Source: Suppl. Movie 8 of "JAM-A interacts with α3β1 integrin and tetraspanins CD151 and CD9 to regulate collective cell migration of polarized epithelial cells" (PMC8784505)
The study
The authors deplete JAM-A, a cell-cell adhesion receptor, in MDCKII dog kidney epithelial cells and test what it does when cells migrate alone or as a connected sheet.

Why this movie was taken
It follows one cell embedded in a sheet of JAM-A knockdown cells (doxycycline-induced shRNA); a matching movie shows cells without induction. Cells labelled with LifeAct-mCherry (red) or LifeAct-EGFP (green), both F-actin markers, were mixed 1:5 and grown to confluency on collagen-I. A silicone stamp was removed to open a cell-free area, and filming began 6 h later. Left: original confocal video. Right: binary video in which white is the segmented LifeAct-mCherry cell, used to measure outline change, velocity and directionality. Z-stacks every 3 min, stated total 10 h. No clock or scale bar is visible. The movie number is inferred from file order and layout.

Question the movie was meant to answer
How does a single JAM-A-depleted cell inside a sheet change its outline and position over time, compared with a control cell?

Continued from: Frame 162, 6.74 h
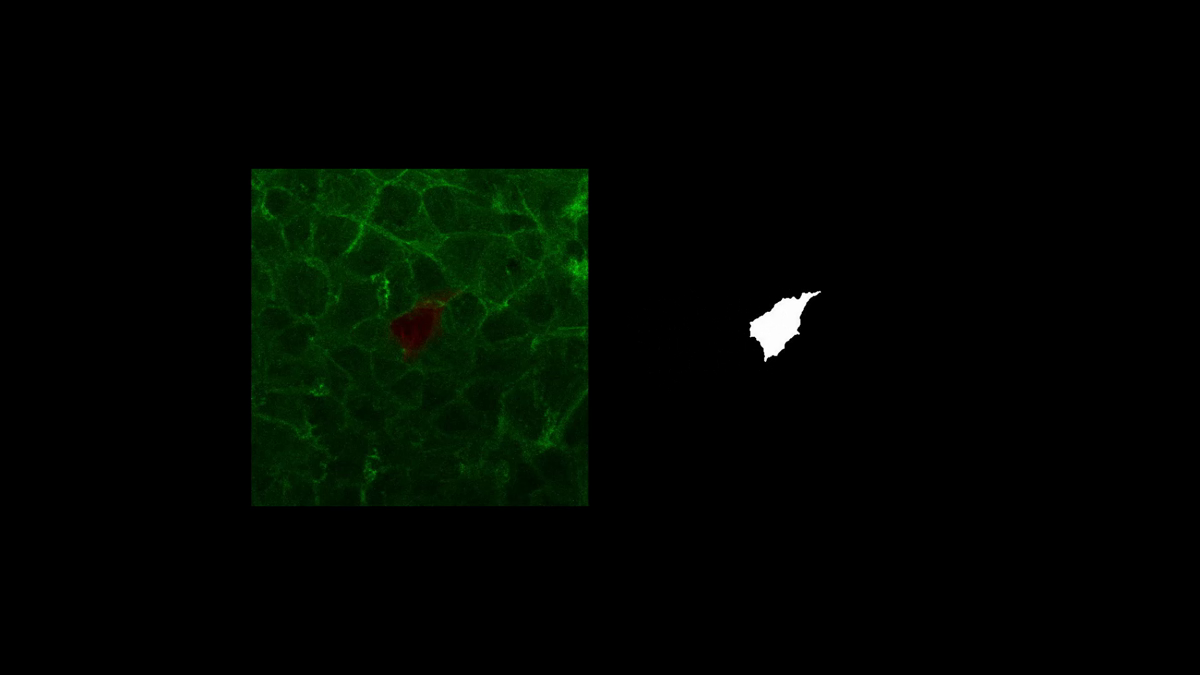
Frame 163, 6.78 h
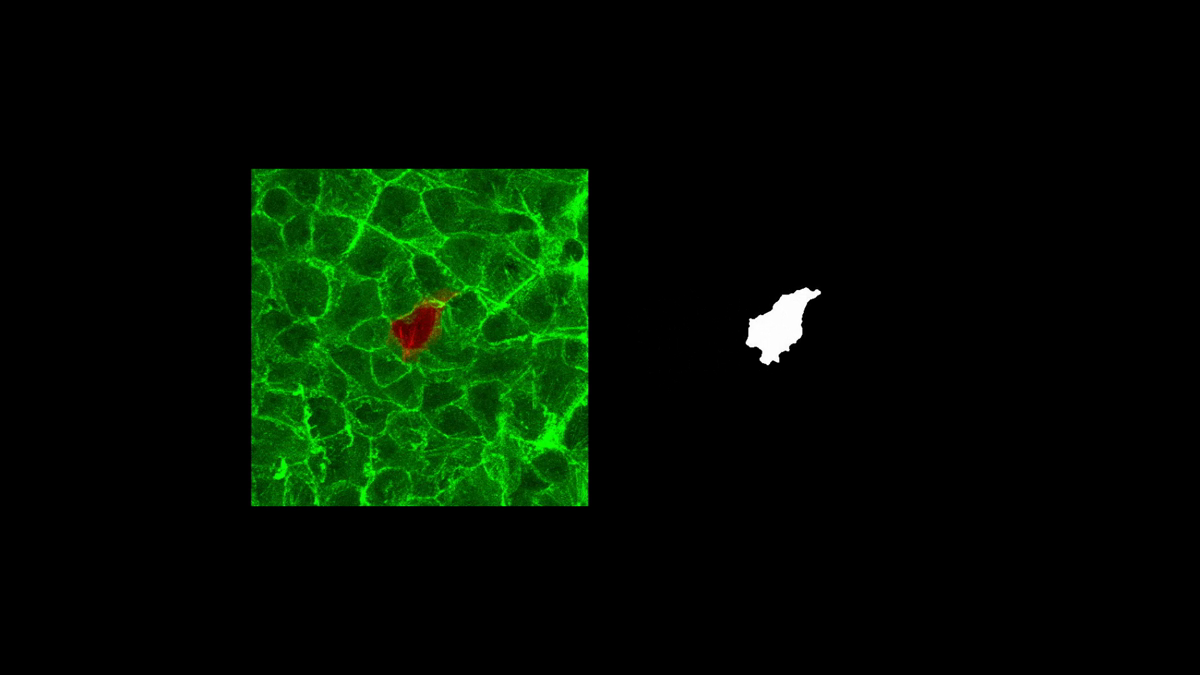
The mCherry cell barely changes over these three minutes: its body holds its place among the same neighbours and its leading tip reaches about as far as before, looking broader at the end rather than longer. Both LifeAct signals recover together throughout the sheet, far too uniformly for every cell to have rebuilt its F-actin. The dimming was therefore a lapse in focus or illumination. Several bright border patches seen only in the dim frame are no longer prominent, which favours a change in focal height.

The cell's V of stress fibres is clear again, converging on the same corner, and the tense neighbour vertex keeps its dense actin and radiating fibres, so these probable anchorages persisted. The thin skirts overlapping EGFP return at the flanks and rear, so the narrower outline at 6.74 h was mostly missed signal, not retraction. Outline-change values across these frames would overstate real protrusion and retraction.

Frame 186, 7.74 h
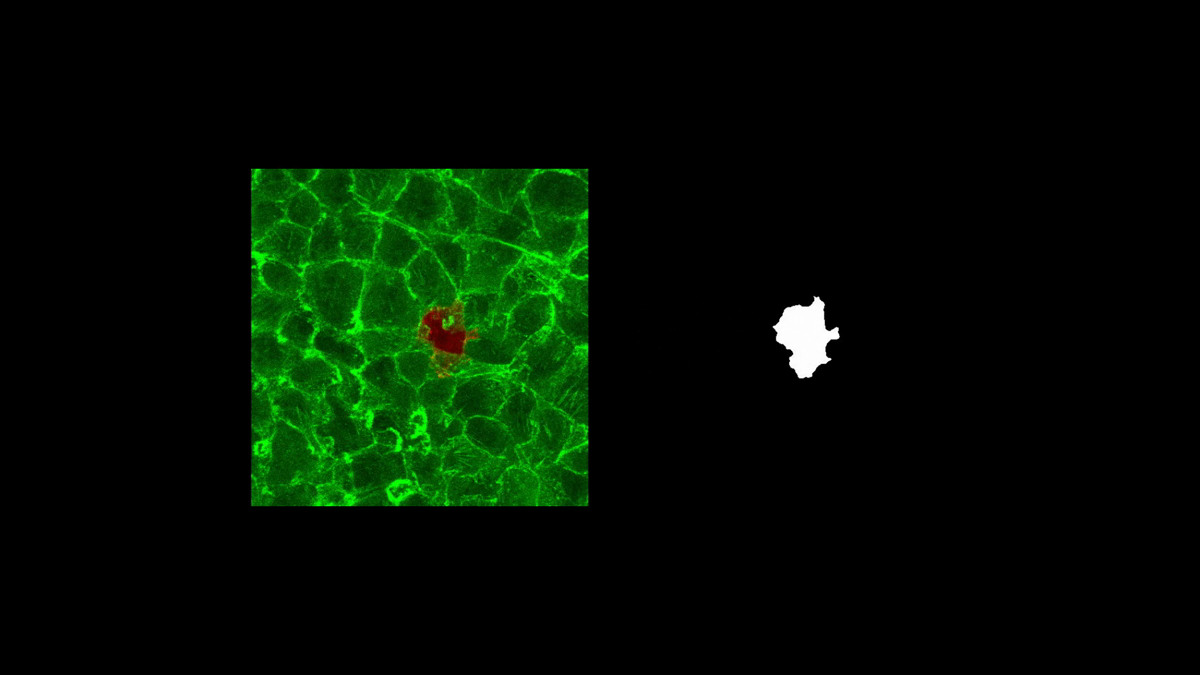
The mCherry cell stops advancing its leading tip and brings up its rear, then re-protrudes along the sheet. From 6.78 to about 7.28 h the tip shortens and blunts while a second process grows from the opposite front corner by 7.11 h, leaving a triangular cell with a straight forward flank strung between two corners. That shape fits contractile actin between adhesive corners. The rear moves forward steadily, but the cells around it shift by the same amount, so nearly all of the headway is probably carriage with the sheet.

The fastest change comes between 7.57 and 7.74 h. The straight flank breaks up, a prong emerges from it, and a broad lobe spreads sideways. An EGFP patch now indents the dense mCherry body and the V of fibres is no longer distinct. Stress-fibre loss with Rac-driven cryptic protrusion is likely, although a neighbour sliding over it could mask fibres.

The neighbour vertex with the densest radiating actin is carried to the edge of the field by about 7.4 h and is mostly out of view by 7.7 h, so its disappearance does not show that tension relaxed there.

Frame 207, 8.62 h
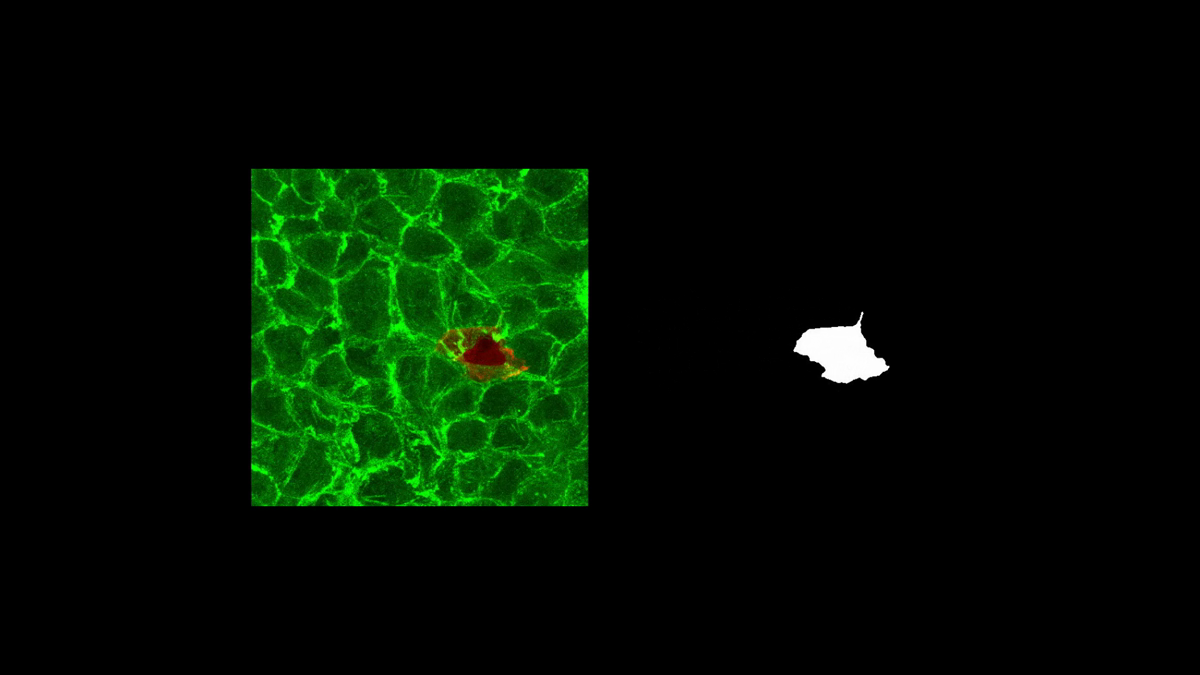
The mCherry cell swaps its broken-up front for a new forward lobe, but most of its travel is probably still carriage, because surrounding cells shift almost as far. By 7.87 h the notches around the front prong partly fill, and by 8.20 h the flank is smooth again. One front corner then pushes forward, draws back slightly by 8.45 h and extends strongly by 8.62 h, overlapping EGFP neighbours as another likely cryptic lamellipodium. The rear corner moves less than the sheet, so the cell elongates toward the gap. Its lateral prong thins to a thread ending along a neighbour border, consistent with a tether still attached there, rather than an active front.

The EGFP patch over the cell changes from arc to wavy line repeatedly while the dense mCherry-only body shrinks. This strengthens the idea that a neighbour's ruffling edge is sliding over the cell, and weakens the inference of stress-fibre loss at 7.74 h. Nearby, curled actin structures similarly reshape within minutes, and a long bundle spanning several neighbours is no longer distinct by 8.62 h, suggesting local tension is redistributed.

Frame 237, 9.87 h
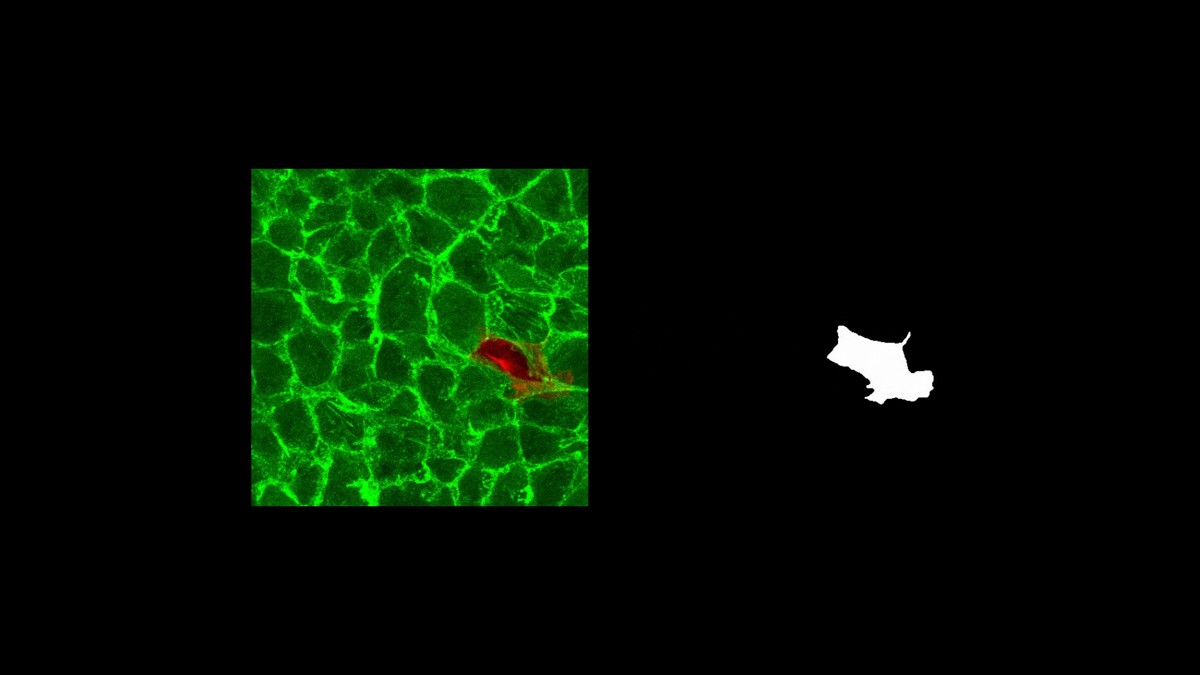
The mCherry cell rebuilds a front-to-rear axis, but its net travel toward the gap is still close to that of its neighbours, so carriage with the sheet remains the main explanation. The forward lobe of 8.62 h does not last: by 8.83 h the front is broad and rounded, and by 9.04 h nearly straight. From 9.25 h one front corner grows a prong that widens into a lobe by 9.87 h, overlapping EGFP as another likely cryptic lamellipodium.

At the opposite end, a rounded bud appears by 9.46 h near a neighbour border, then becomes a pointed corner by 9.87 h. The flanks turn concave as a bright LifeAct-mCherry bundle forms along the body, consistent with actomyosin tension between two anchored ends. The lateral thread shortens and re-extends from the same corner, so it may be a dynamic retraction fibre or tether.

The overlying EGFP ruffle largely clears by 9.04 h, re-exposing the dense body and supporting transient neighbour overlap.

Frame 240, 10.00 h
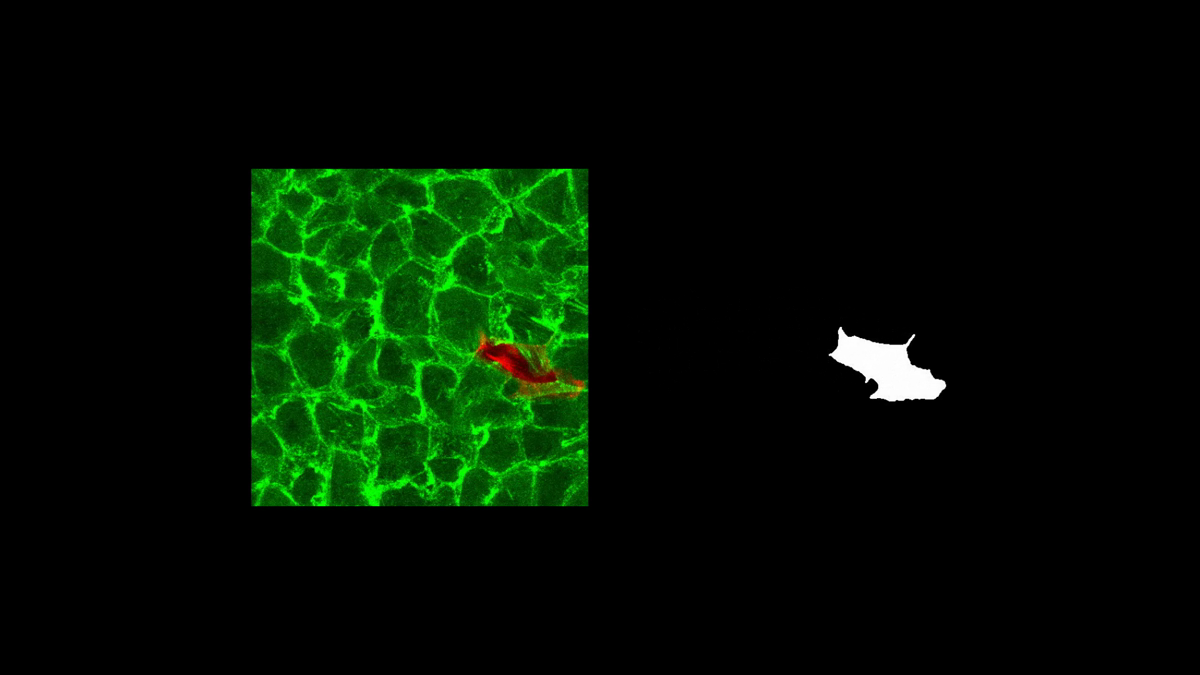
The mCherry cell ends the movie by stretching toward the gap: over these last few minutes its front lobe advances three or more times as far as the neighbouring cells shift, while its rear hardly moves. This extension is therefore mostly its own protrusion rather than carriage. The lobe is rounded at 9.92 h and tapers by 10.00 h, still overlapping EGFP, as expected for a cryptic lamellipodium, and the dense body begins to lengthen behind it.

The two rear corners sharpen and the notch on one flank becomes a smooth arc, consistent with tension between attached points. The single LifeAct-mCherry bundle gives way to several lengthwise bundles, suggesting contractile stress fibres loaded between front and rear. The lateral thread persists.

Across the movie, the cell repeatedly reshapes while its net travel roughly equals that of the surrounding cells. Whether JAM-A loss causes this cannot be told from one induced cell.

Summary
The MDCKII sheet closes open collagen while its embedded LifeAct-mCherry cell repeatedly rebuilds its front and rear. Probable cryptic lamellipodia extend beneath neighbours, and stress fibres span anchored corners. Neighbours may both carry the cell and hold it back.

The cell moves with the sheet until 1.26 h, then largely stalls until about 4.2 h, stretched between a bright neighbour contact and a tail, while neighbours pass it by about two thirds of a cell width. Between 4.23 and 4.64 h a flank lobe turns forward and the tail snaps in, so the cell regains much of the lost ground. The sheet edge leaves the field by about 4.5 h. From then on the cell moves mostly in step with its neighbours while still swapping fronts, including a pointed front at 6.65 h and a lobed shape at 7.74 h. It ends elongated toward the gap. Gaps opened among cells near the front between about 1.8 and 5 h and were mostly repaired. The first opened around a neighbour that rounded up, probably for division; another cell at the free edge appeared to divide at about 1.97 h.

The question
The movie answers this partly. The JAM-A-depleted cell changes outline continually: blocky at 0.00 h, tailed at 3.47 h, pointed at 6.65 h, lobed at 7.74 h and stretched at 10.00 h. Its position shifts toward the gap by roughly three and a half cell diameters, little between 1.3 and 4.2 h and mostly afterwards. Neighbours travel about as far overall, so the mask's velocity is largely carriage by the sheet. The outline is unreliable around 6.74 h, when signal dims.

In the matching uninduced movie, one cell scores almost the same: overlap of successive outlines averages 0.88 against 0.87 here, and directionality is 0.61 against 0.60. The depleted cell's centre moves about a quarter farther per stack, but only if magnification is equal, and the control cell starts nearer the free edge. This movie holds 160 distinct stacks, the control 200. At 3 min per stack this one spans about 8 h, so its labelled durations may be a quarter too long. With one unmatched cell each and no view of the knockdown, no effect can be assigned to JAM-A loss.

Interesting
First, the tail pushed out at about 3.0–3.2 h, held, and came in by two recoils at 4.23–4.27 and 4.48–4.64 h, with the new lobe surging between them. Releasing the rear may help launch the front as well as follow it. I am moderately confident of the order; paxillin imaging with traction force microscopy, or laser cutting of the tail, would test cause.

Second, a slit between leader and follower opened and reopened (widest near 3.1, 3.97 and 4.52 h), apparently as the leader alternated between forward spreading and backward sealing. Junctions may yield under strain and be repaired by actin protrusion. The timing is suggestive but comes from one pair; E-cadherin and tension-sensor imaging with and without JAM-A, plus Arp2/3 inhibition, would test it.

Third, an EGFP ruffle seemed to slide over the mCherry cell from about 7.6–7.7 h and cleared by 9.04 h. Neighbours may override one another dynamically rather than only abut. I am moderately confident of overlap but not of its order in height; unprojected z-stacks with membrane markers would settle that.

